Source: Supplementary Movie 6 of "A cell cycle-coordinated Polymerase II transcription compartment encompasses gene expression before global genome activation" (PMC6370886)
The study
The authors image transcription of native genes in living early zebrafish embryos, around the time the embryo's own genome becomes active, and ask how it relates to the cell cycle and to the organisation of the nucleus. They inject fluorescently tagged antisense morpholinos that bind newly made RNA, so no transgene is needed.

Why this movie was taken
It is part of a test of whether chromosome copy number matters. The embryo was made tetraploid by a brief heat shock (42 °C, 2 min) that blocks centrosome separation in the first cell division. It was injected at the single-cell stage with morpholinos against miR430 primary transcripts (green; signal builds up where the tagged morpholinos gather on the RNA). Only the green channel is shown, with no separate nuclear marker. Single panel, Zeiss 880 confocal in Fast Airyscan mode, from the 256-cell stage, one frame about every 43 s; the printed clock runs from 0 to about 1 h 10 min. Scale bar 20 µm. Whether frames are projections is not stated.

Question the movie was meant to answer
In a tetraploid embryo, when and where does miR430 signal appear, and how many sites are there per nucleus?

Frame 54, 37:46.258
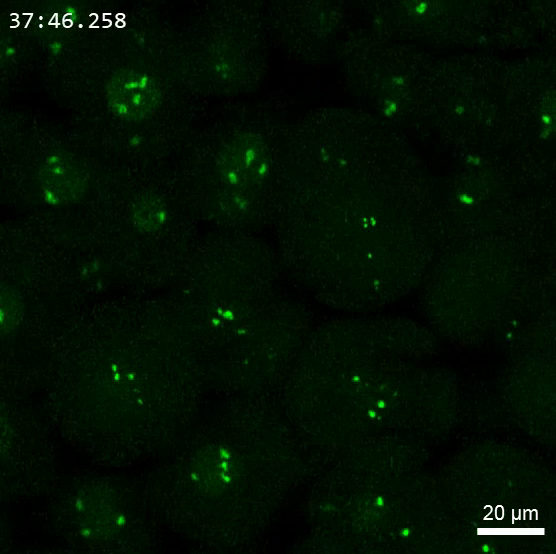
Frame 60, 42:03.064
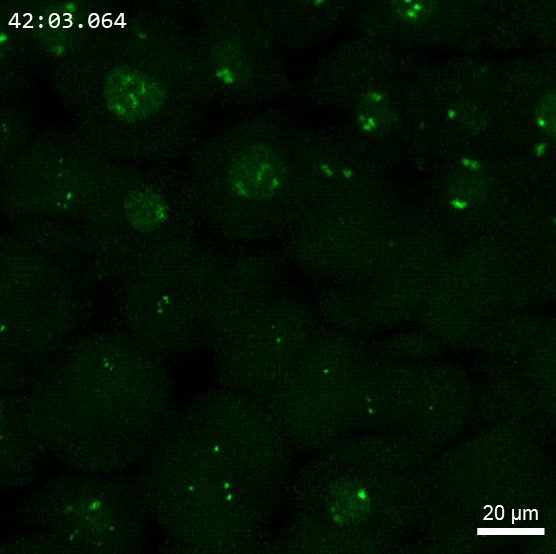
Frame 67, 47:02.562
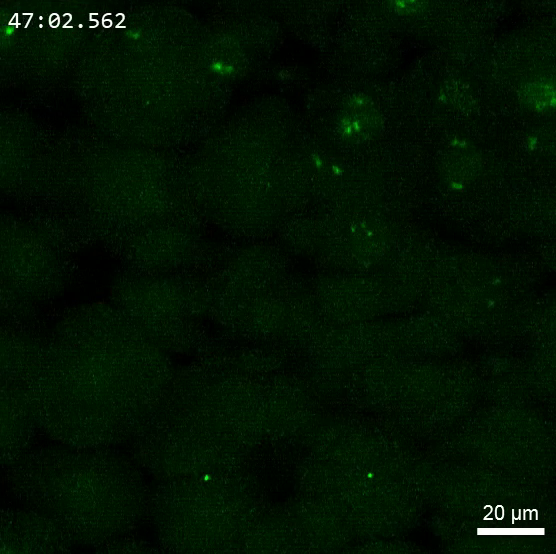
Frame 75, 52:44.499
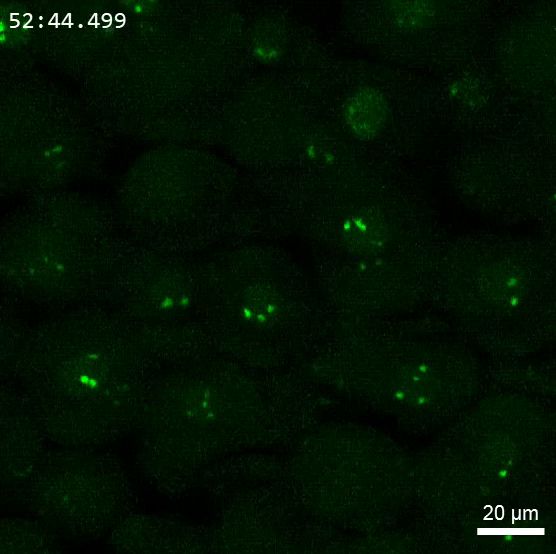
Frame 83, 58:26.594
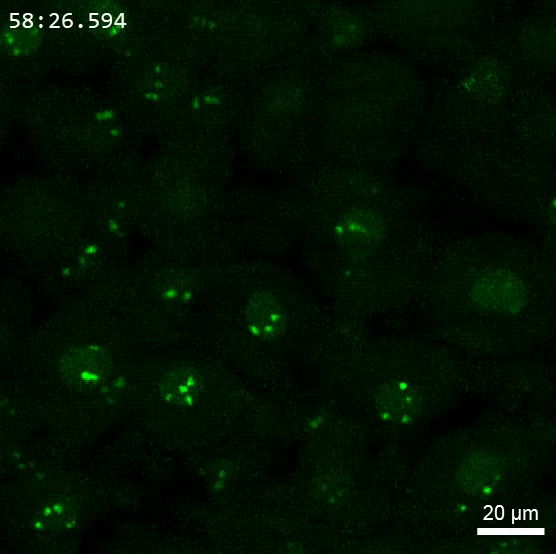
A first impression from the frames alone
Two ways of ending a miR430 cycle: compact RNA carried into mitosis, or RNA spreading through a still-intact nucleus. Seen in frames: first-wave nuclei, and the earlier second-wave ones, lose their halo while foci are bright. Later nuclei lose foci first, while the halo fills and persists for minutes, and then the halo goes. Within 37-42 min both modes occur in neighbouring cells. In several nuclei the non-focal signal rises as foci fall (about 25-40% by the notes), which argues against simple focus loss. Inference: transcription may stop, or RNA may be released from the gene, before mitosis in older cycles, whereas early cycles are interrupted by mitosis. Nuclear entry of unbound morpholino could add to the halo.

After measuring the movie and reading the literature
Gene spots fade earlier; nuclear glow likely background
In young zebrafish embryo cells the bright spots of miR430 RNA outlast the nuclear glow and persist into division, while in later cycles they have mostly dimmed before the glow is lost; the glow itself behaves like background probe in the nucleus, and nothing here shows RNA spreading out of the spots.

Three tests could not be made: there is no movie of a control morpholino, no envelope or polymerase marker, and timing against chromatin condensation in Movie 1 failed twice. The conclusions are limited accordingly.

Early zebrafish nuclei make miR430 RNA at a few bright spots. The first reader saw that in some cells the spots outlast the nuclear glow, while in others the glow outlasts the spots, and proposed that RNA spreads from the gene through the intact nucleus.

The order of events is real. Of 14 main-movie nuclei followed to halo collapse, 7 still held at least 0.68 of their peak focus signal and 6 held 0.13 or less, with one at 0.34. Three of the six show tiny residual dots afterwards, so this is a continuum rather than two modes. Movie 3 repeats the shift: below 0.25 in 0 of 3 early, 1 of 10 middle and 8 of 14 late nuclei. Yet only 1 of 27 there reached zero, and 6 of 14 late nuclei kept 0.47 or more, so a longer cycle is not a sufficient explanation. These tracks were automatic and sampled every 158 s.

The glow is poor evidence for released RNA. In Movie 3, znf and miR430 probes in different colours fill and leave nuclei together (correlation 0.79 or more in 26 of 27), and the miR430 halo does not rise after the focus peak in 23 of 27. The znf probe is not neutral, since znf RNA shares the same foci. Mismatch morpholino stills show glowing nuclei without foci, and sense, triptolide and znf mismatch stills fainter ones. In the main movie the halo rises more slowly after the focus peak in 8 of 11 nuclei, but faster in J, F and B, and gain matches loss in J and E. A minor contribution from released RNA is therefore not excluded.

Why foci fade is untested. A probe for RNA cannot separate an end of transcription from RNA clearance or early prophase.

The source paper already plots the rise and fall of foci and reports reduced signal into prophase and metaphase. Its tetraploid panels give only foci number and expressing-nucleus counts. A 2024 study with a similar probe followed complete cycles and treats bodies as gone once the envelope opens; its extended figures could not be seen. What remains new is small: a counted shift, in two embryos, in how much focus signal is left when the halo is lost. The more striking half of the claim, RNA spreading, is most likely a probe effect.

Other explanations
A. RNA released from foci fills the nucleus (first reader). For: J and F gain halo faster as foci fall, and gain matches loss in J (13.9k against 12.4k) and E (12.5k against 10.3k). Against: no balance in B (10.7k against 27.7k), D (6.4k against 1.3k) or F (18.5k against 3.6k); slower halo in 8 of 11; no rise in 23 of 27 in Movie 3; halo in mismatch stills. About 12% as the main source; a minor share is not excluded.
B. Both morpholinos bind many nuclear RNAs made in later cycles, so the halo is RNA but not released from foci. For: halo is higher in later cycles. Against: mismatch nuclei glow too. About 10%; not separable here.
C. Foci leave the imaged plane. Against: several foci dim together with the nuclear disc in view. About 7%.
D. Bleaching or probe depletion. For: peak brightness falls through the movie. Against: bright new foci arise beside fading ones. About 5%.
E. Heat shock or tetraploidy. Against: Movie 3, not described as tetraploid, shows the same shift. About 5%.
F. Foci dim because early prophase has begun with the envelope intact. Source Supplementary Fig 2e shows foci still visible in prophase, but dimming is reported there. About 30% as the cause of the timing; compatible with (1).

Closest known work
Nearest: PMC6370886 (source, opened). Same foci, rise and fall in each cycle, reduced signal into mitosis. Left as new: the fraction of focus signal left at halo loss drops in later cycles, counted in two movies.
PMC11021188 (Ugolini 2024, passages read): same probe type with Pol II Ser2P through complete cycles; frames after envelope disassembly not analysed because the bodies had disassembled. Its Extended Data could not be viewed and may show earlier fading.
PMC6803375 (Sato 2019, passages read): miR-430 morpholino with Pol II Ser2P Fab, little Ser2P on mitotic chromosomes; no timing against envelope breakdown in those passages.
PMC9667882 (abstract only): in Drosophila, Pol II clusters disperse progressively later in interphase as nascent transcripts accumulate. Different animal, polymerase rather than RNA.

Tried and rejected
- Halo gain against focus loss: balances in J and E, not in B, D or F, so not conserved.
- Halo acceleration during focus loss: absent in 8 of 11, present in J, F and B. My first version said it was not found; that was too strong.
- Peak halo against peak focus, 18 nuclei: Spearman -0.47, p 0.047, confounded by cycle, not used.
- Movie 1 automatic timing against H2B condensation: 75 tracks, none passed; stricter linking, none passed. A failed method, not a negative result.
- Movie 1 strips, picked by condensation score: two hop between nuclei and two converge on one. Of the rest, one keeps 128 of 196 at condensation; three dim to 31 of 204, 20 of 103 and 44 of 206 while H2B looks smooth, but one of these is lost before condensing and one has doubtful identity; one holds 31 of 78 in the last smooth frame; one stays bright until lost. Halo did not rise (28 to 22) in the third dimming nucleus. Too weak to count.
- Movie 2 too coarse; Movie 4 has no nuclear signal.
- Literature searches gave no direct match.

